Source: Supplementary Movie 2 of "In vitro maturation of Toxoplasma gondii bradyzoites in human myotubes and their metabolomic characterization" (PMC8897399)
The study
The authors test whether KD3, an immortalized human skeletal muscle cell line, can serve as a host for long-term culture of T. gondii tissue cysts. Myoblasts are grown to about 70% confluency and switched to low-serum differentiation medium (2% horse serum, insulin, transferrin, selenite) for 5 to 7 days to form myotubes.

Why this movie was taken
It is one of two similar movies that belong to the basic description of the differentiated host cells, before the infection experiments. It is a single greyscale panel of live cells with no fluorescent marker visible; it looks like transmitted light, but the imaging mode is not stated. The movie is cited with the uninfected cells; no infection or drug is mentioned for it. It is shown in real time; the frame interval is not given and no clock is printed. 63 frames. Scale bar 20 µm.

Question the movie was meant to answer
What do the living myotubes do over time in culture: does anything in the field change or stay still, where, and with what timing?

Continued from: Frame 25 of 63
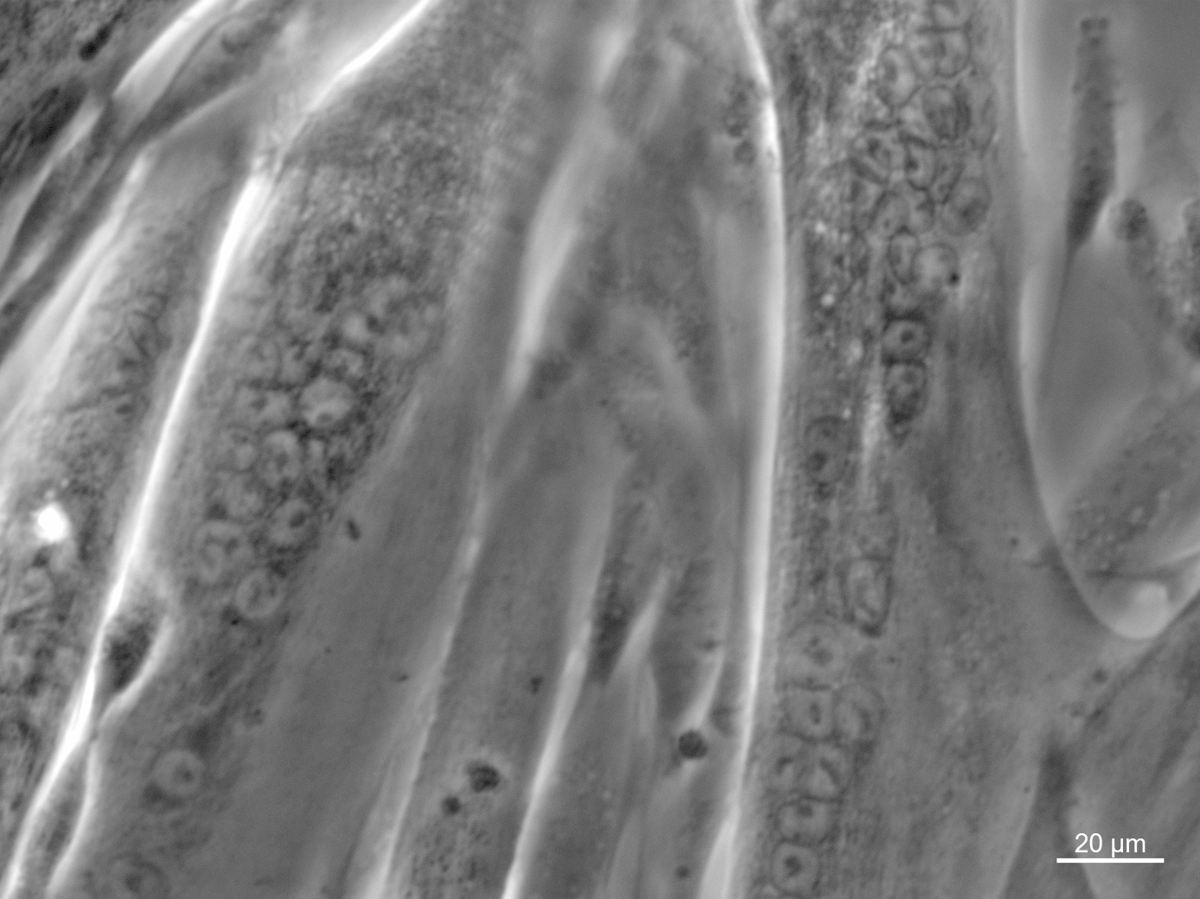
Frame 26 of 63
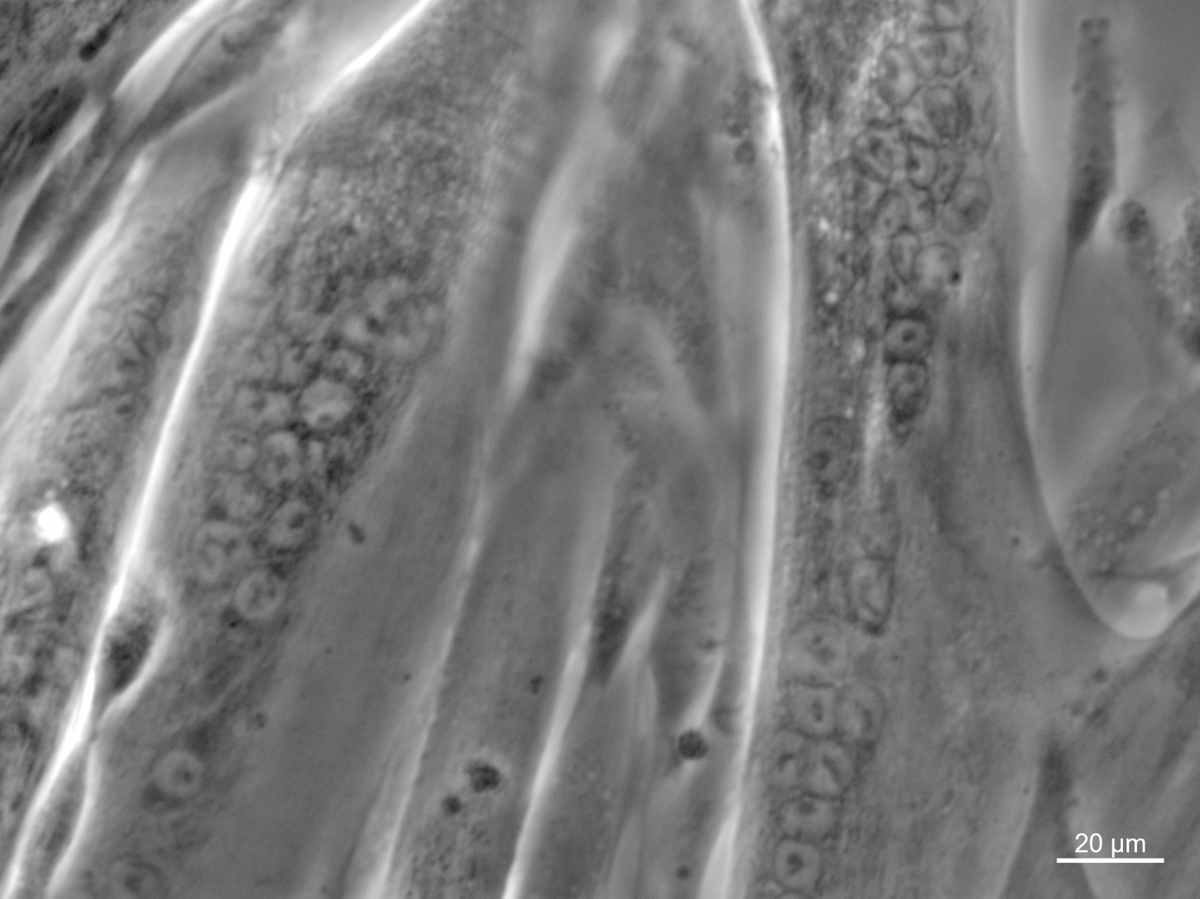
Both myotubes recoil from the strong twitch. In one step the right myotube's left border moves about 0.95 µm back toward its nuclei, roughly 80% of its outward excursion. The bright granules and isolated nucleus return by about 0.55 µm, and the opposite border eases back by about 0.3 µm. The left myotube's granular regions separate again in the same frame.

The fast recoil shows that the myotube stores the work of contraction elastically, probably in its cortex, adhesions and the desmin and titin scaffolds known from muscle, none of which is labelled here. The missing fifth may be slower viscous recovery or some remaining force. Loss of cross-bridge tension explains the step without any separate inward pull. The dark bodies just outside the border moved less than the border did during the twitch and fall back by only about 0.15 µm, as passive bystanders would. The body beside the far-right slender cell barely moves.

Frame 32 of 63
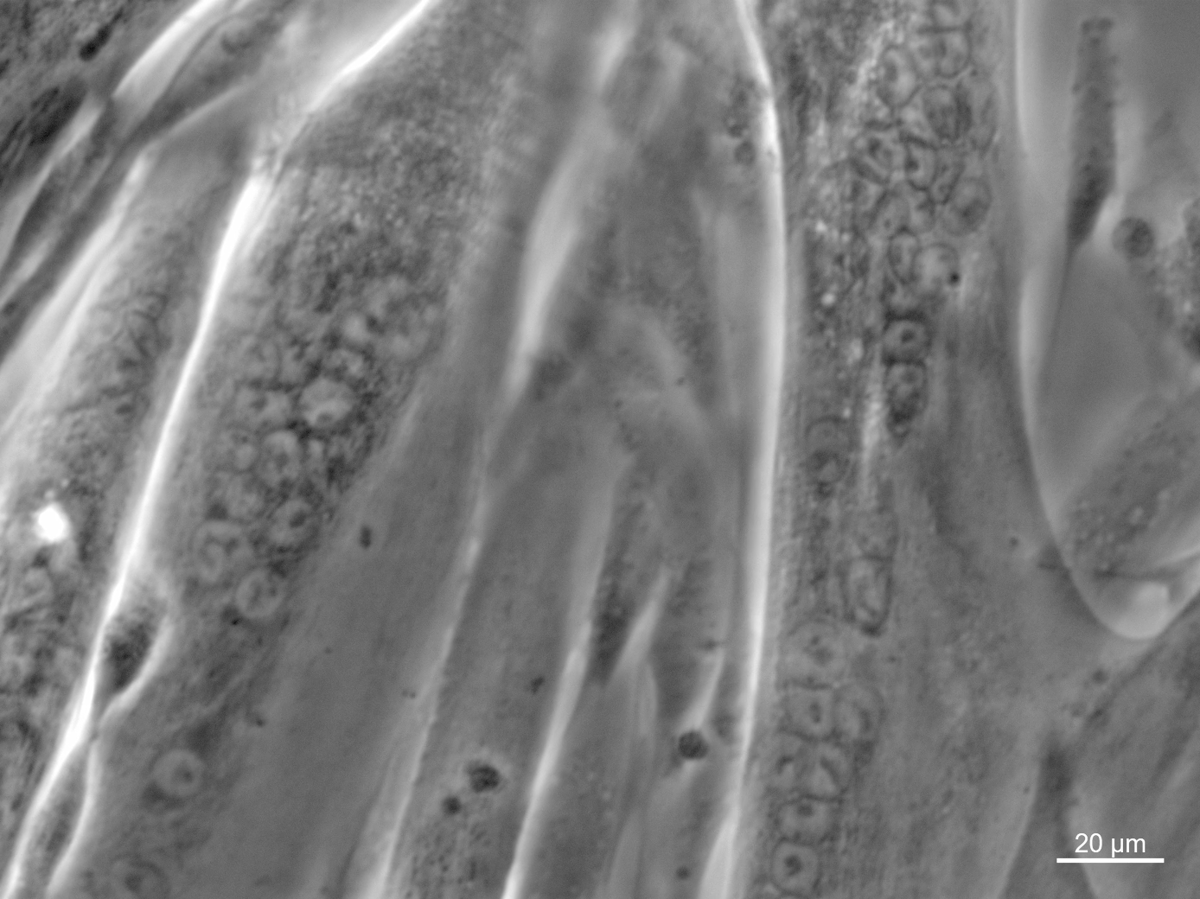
The myotubes twitch twice, first weakly and then strongly. At frame 27 the right border moves outward by only about 0.15 µm, before its recoil is complete, and the left myotube shows a matching trace of shortening. From frame 28 to 31 both rest. By frame 32 the right border has moved outward by about 1.1 µm in one step, with the bright granules following by about 0.65 µm and the paired nuclei by about 0.4 µm. The opposite border shifts about 0.3 µm inward beside the cleft. The left myotube shortens by nearly 0.8 µm between its upper granular regions.

A weak event directly after a strong one could be activation during incomplete recovery, when less calcium is available for release, or simply a weaker drive; the movie cannot tell. The strong twitch repeats the displacement pattern of frame 25 closely, so the same parts of the myotubes seem to be engaged each time. Beside the far-right slender cell, the rounded body glides another 2 to 3 µm, clear of the cell, as loose debris or a detached cell would.

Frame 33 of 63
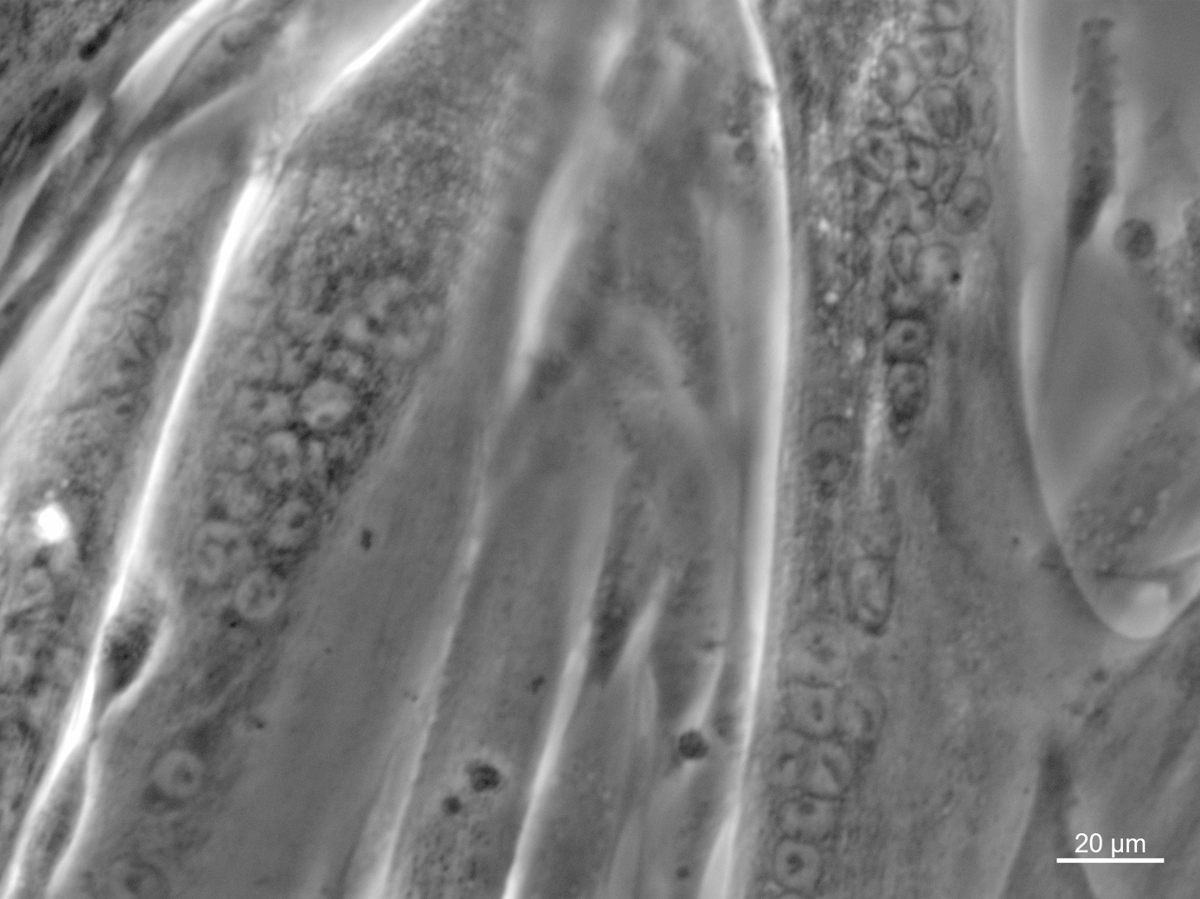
The strong twitch relaxes. In a single step the right myotube's left border springs back by about 0.8 µm, nearly three quarters of its excursion, and the bright granules and isolated nucleus return by about 0.5 µm. The left myotube's granular regions separate by about 0.6 µm in the same frame. The border remains about 0.3 µm outward of its earlier resting place, so relaxation has a fast part and a slower remainder, as after the large twitch at frame 25.

Fast elastic recoil followed by slow recovery is what a stretched cortex and viscous cytoplasm would give once cross-bridges detach. In muscle generally, relaxation also waits for calcium to be pumped back into the sarcoplasmic reticulum, so the remainder might include fading force. The large twitches leave more of this remainder than the small ones, which returned almost fully within a frame. The cells between the myotubes stay still.

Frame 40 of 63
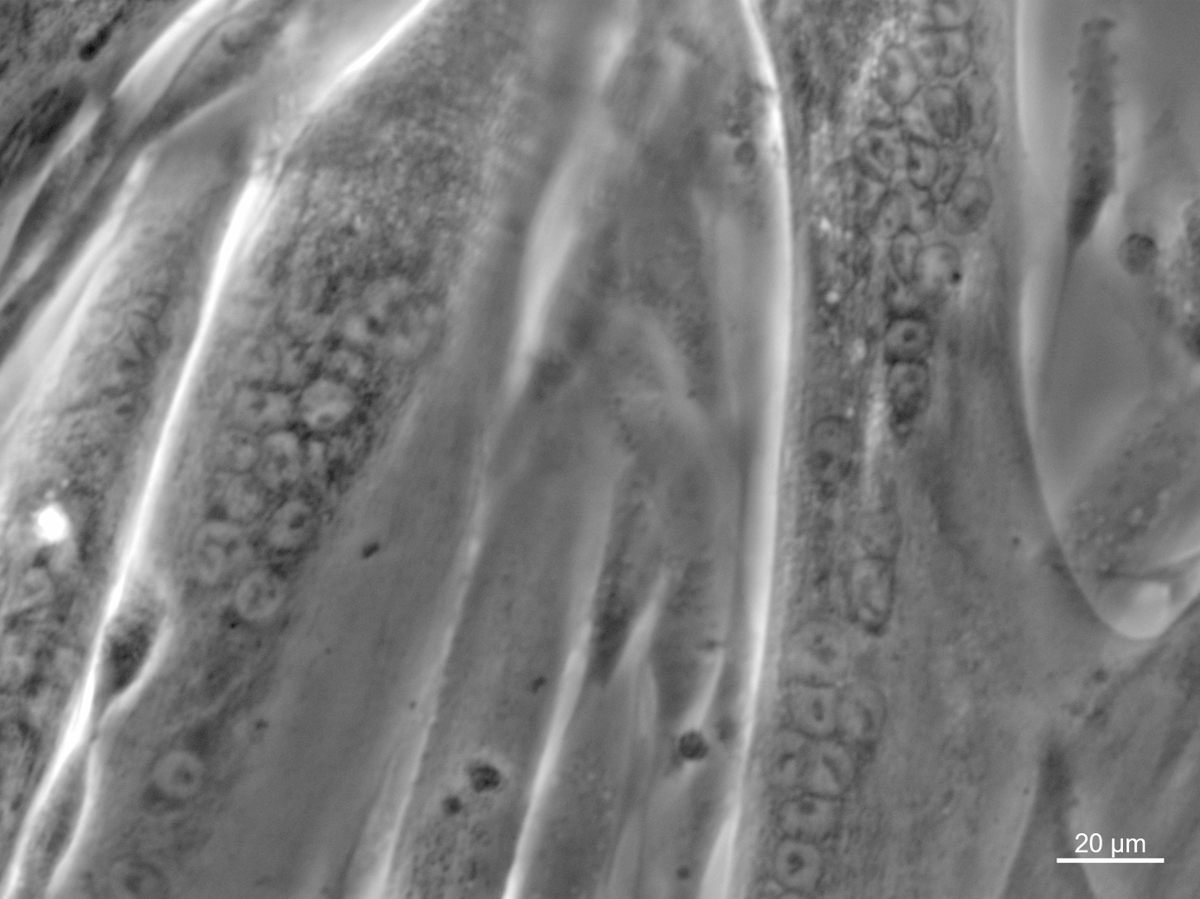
Both myotubes are mostly at rest, with one weak twitch. At frame 35 the right myotube's left border moves outward by about 0.25 µm and the bright granules by about half as much, and both are back by frame 36. The left myotube shortens by about 0.15 µm in the same frame. Such a faint event in both syncytia at once shows how closely they share their drive.

From frame 36 the right border creeps inward by little more than 0.1 µm, and the isolated nucleus hardly moves. This slow settling fits viscous recovery after the strong twitch, with part of it due to drift of the whole field. It gives no sign of a held contraction, because the inward position is the shape the myotube returns to after every event. The longer pause may reflect a slower trigger or exhausted calcium stores, but nothing reports either.

The rounded body beside the far-right slender cell drifts about 2 µm further and changes texture, probably by turning. A particle over the left myotube tumbles and drifts the same way.

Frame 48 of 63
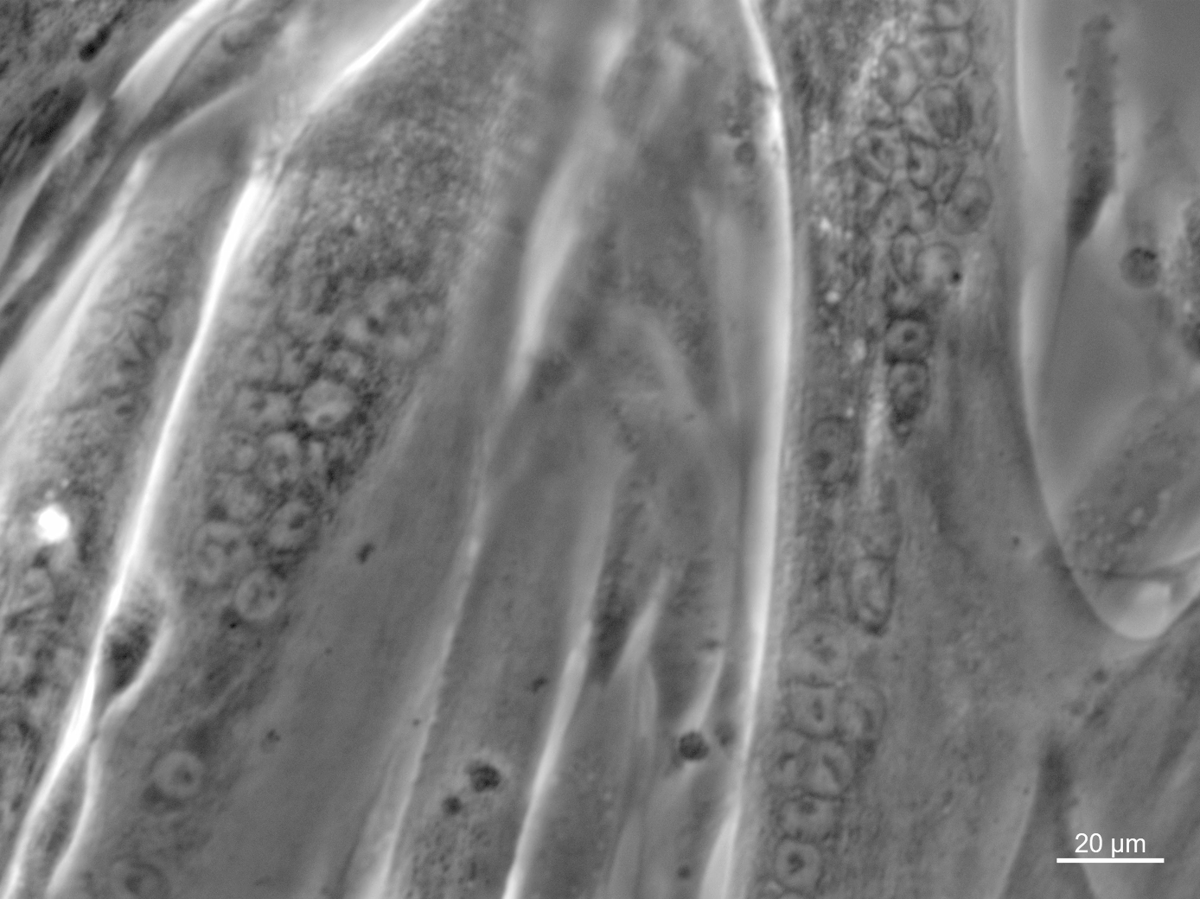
The myotubes stay largely at rest and give one weak, slightly prolonged twitch. At frame 43 the right myotube's left border moves outward by about 0.35 µm, stays there through frame 44, and is almost back at frame 45. The bright granules follow by about 0.2 µm. The left myotube shortens by about 0.15 µm over the same two frames. The plateau resembles the one at frames 11 and 12, at less than half the size, so duration and strength vary separately from event to event.

These weak events come eight frames apart, the longest gap so far, so the rhythm is irregular. A pacemaker would give more even spacing; chance openings of calcium release channels or irregular depolarisations would give this pattern, although neither is visible. Between events the border and nuclei hold their resting positions.

The rounded body beside the far-right slender cell glides another 2 µm or so and turns as it goes. Particles over the left myotube scatter sideways while they drift, as Brownian motion in slow flow would produce.

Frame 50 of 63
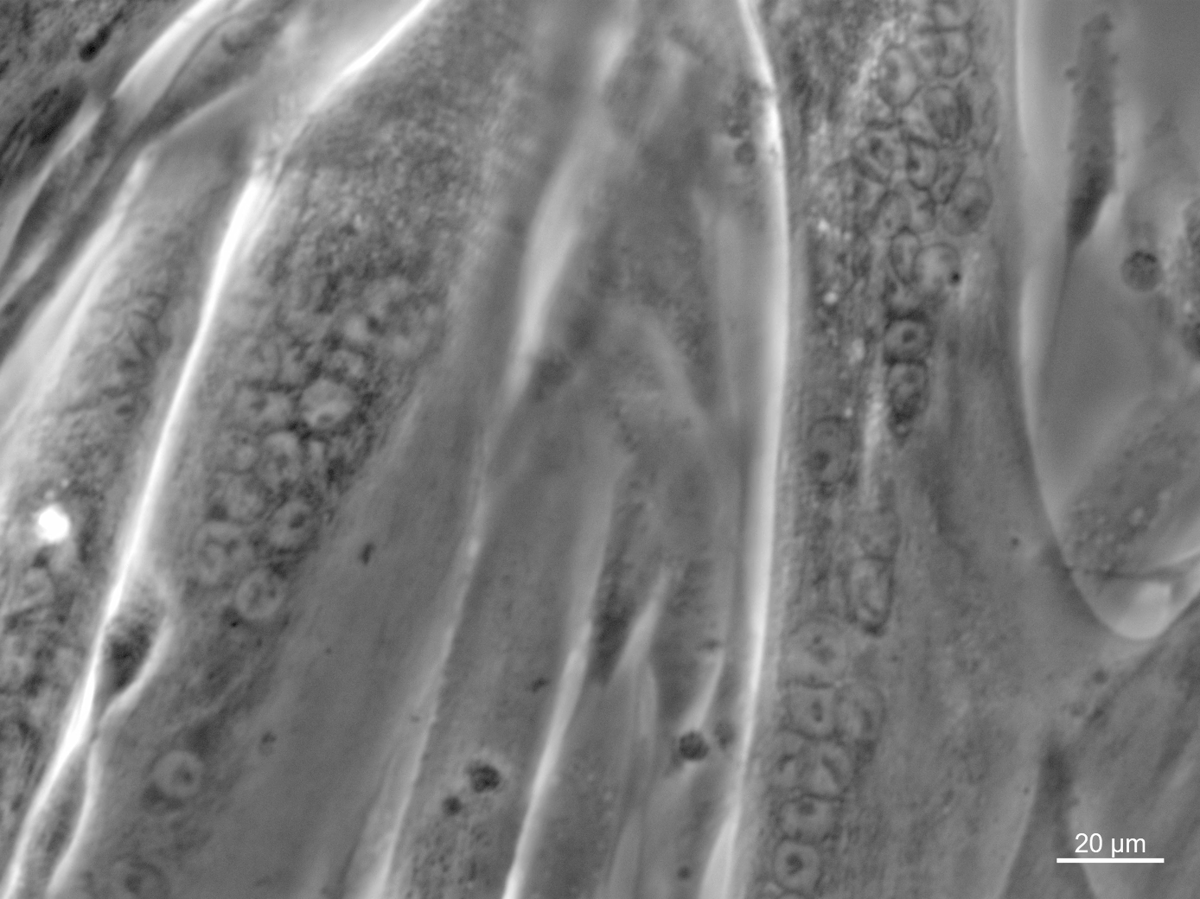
The myotubes twitch again. They are at rest in frame 49, and by frame 50 the right myotube's left border has moved outward by about 0.6 µm. The bright granules follow by about 0.3 µm and the paired central nuclei by about 0.2 µm. The left myotube shortens by about 0.35 µm between its upper granular regions in the same step, and its nuclei are drawn slightly toward that site.

The twitch is about half the size of those at frames 25 and 32 and follows a pause since frame 44. A long rest has therefore not produced a stronger contraction, which speaks against recovery of calcium stores as the only control of strength. The flank moves sideways more than along the axis this time, since the lower nuclei slide only 0.1 to 0.2 µm lengthwise. That fits straightening of the bowed edge under modest tension. The rounded body beside the far-right slender cell drifts about half a micrometre further.

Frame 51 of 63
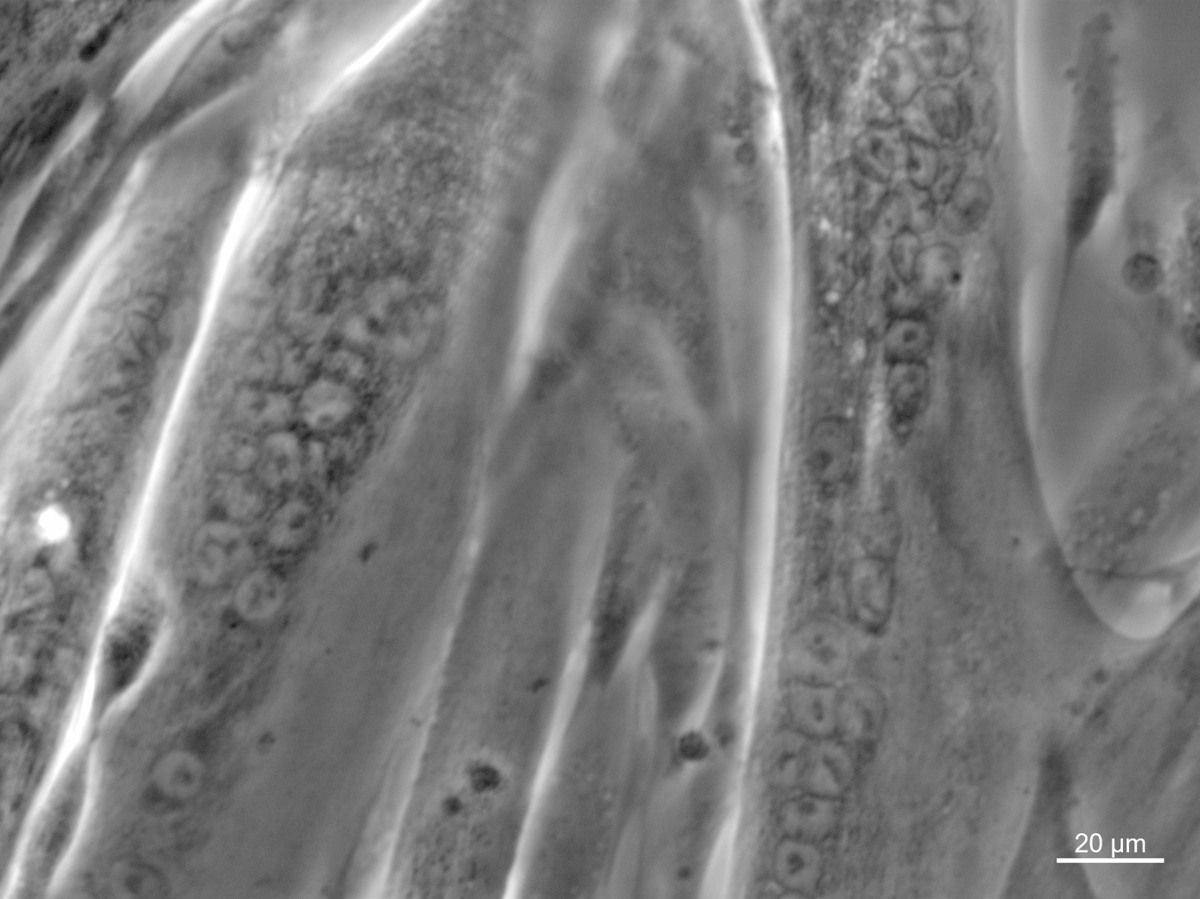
The twitch is over within a frame. The right myotube's left border springs back inward by about 0.5 µm, some four fifths of its excursion, and the bright granules follow by about 0.25 µm. The left myotube's granular regions return fully to their resting separation in the same step.

The inward position has now been regained after every event and held in every pause, so it is the resting shape, and the outward excursions are the contractions. Return within one frame leaves little time for sustained force and fits elastic recoil as cross-bridges detach, probably while calcium falls. The left myotube recovers a little faster than the right, perhaps because the right flank is bowed and more loosely held, or because force fades later there. The dark bodies outside the right border hardly move, as in the earlier twitches. Nothing in this frame indicates a pull from the slender cells between the two myotubes.

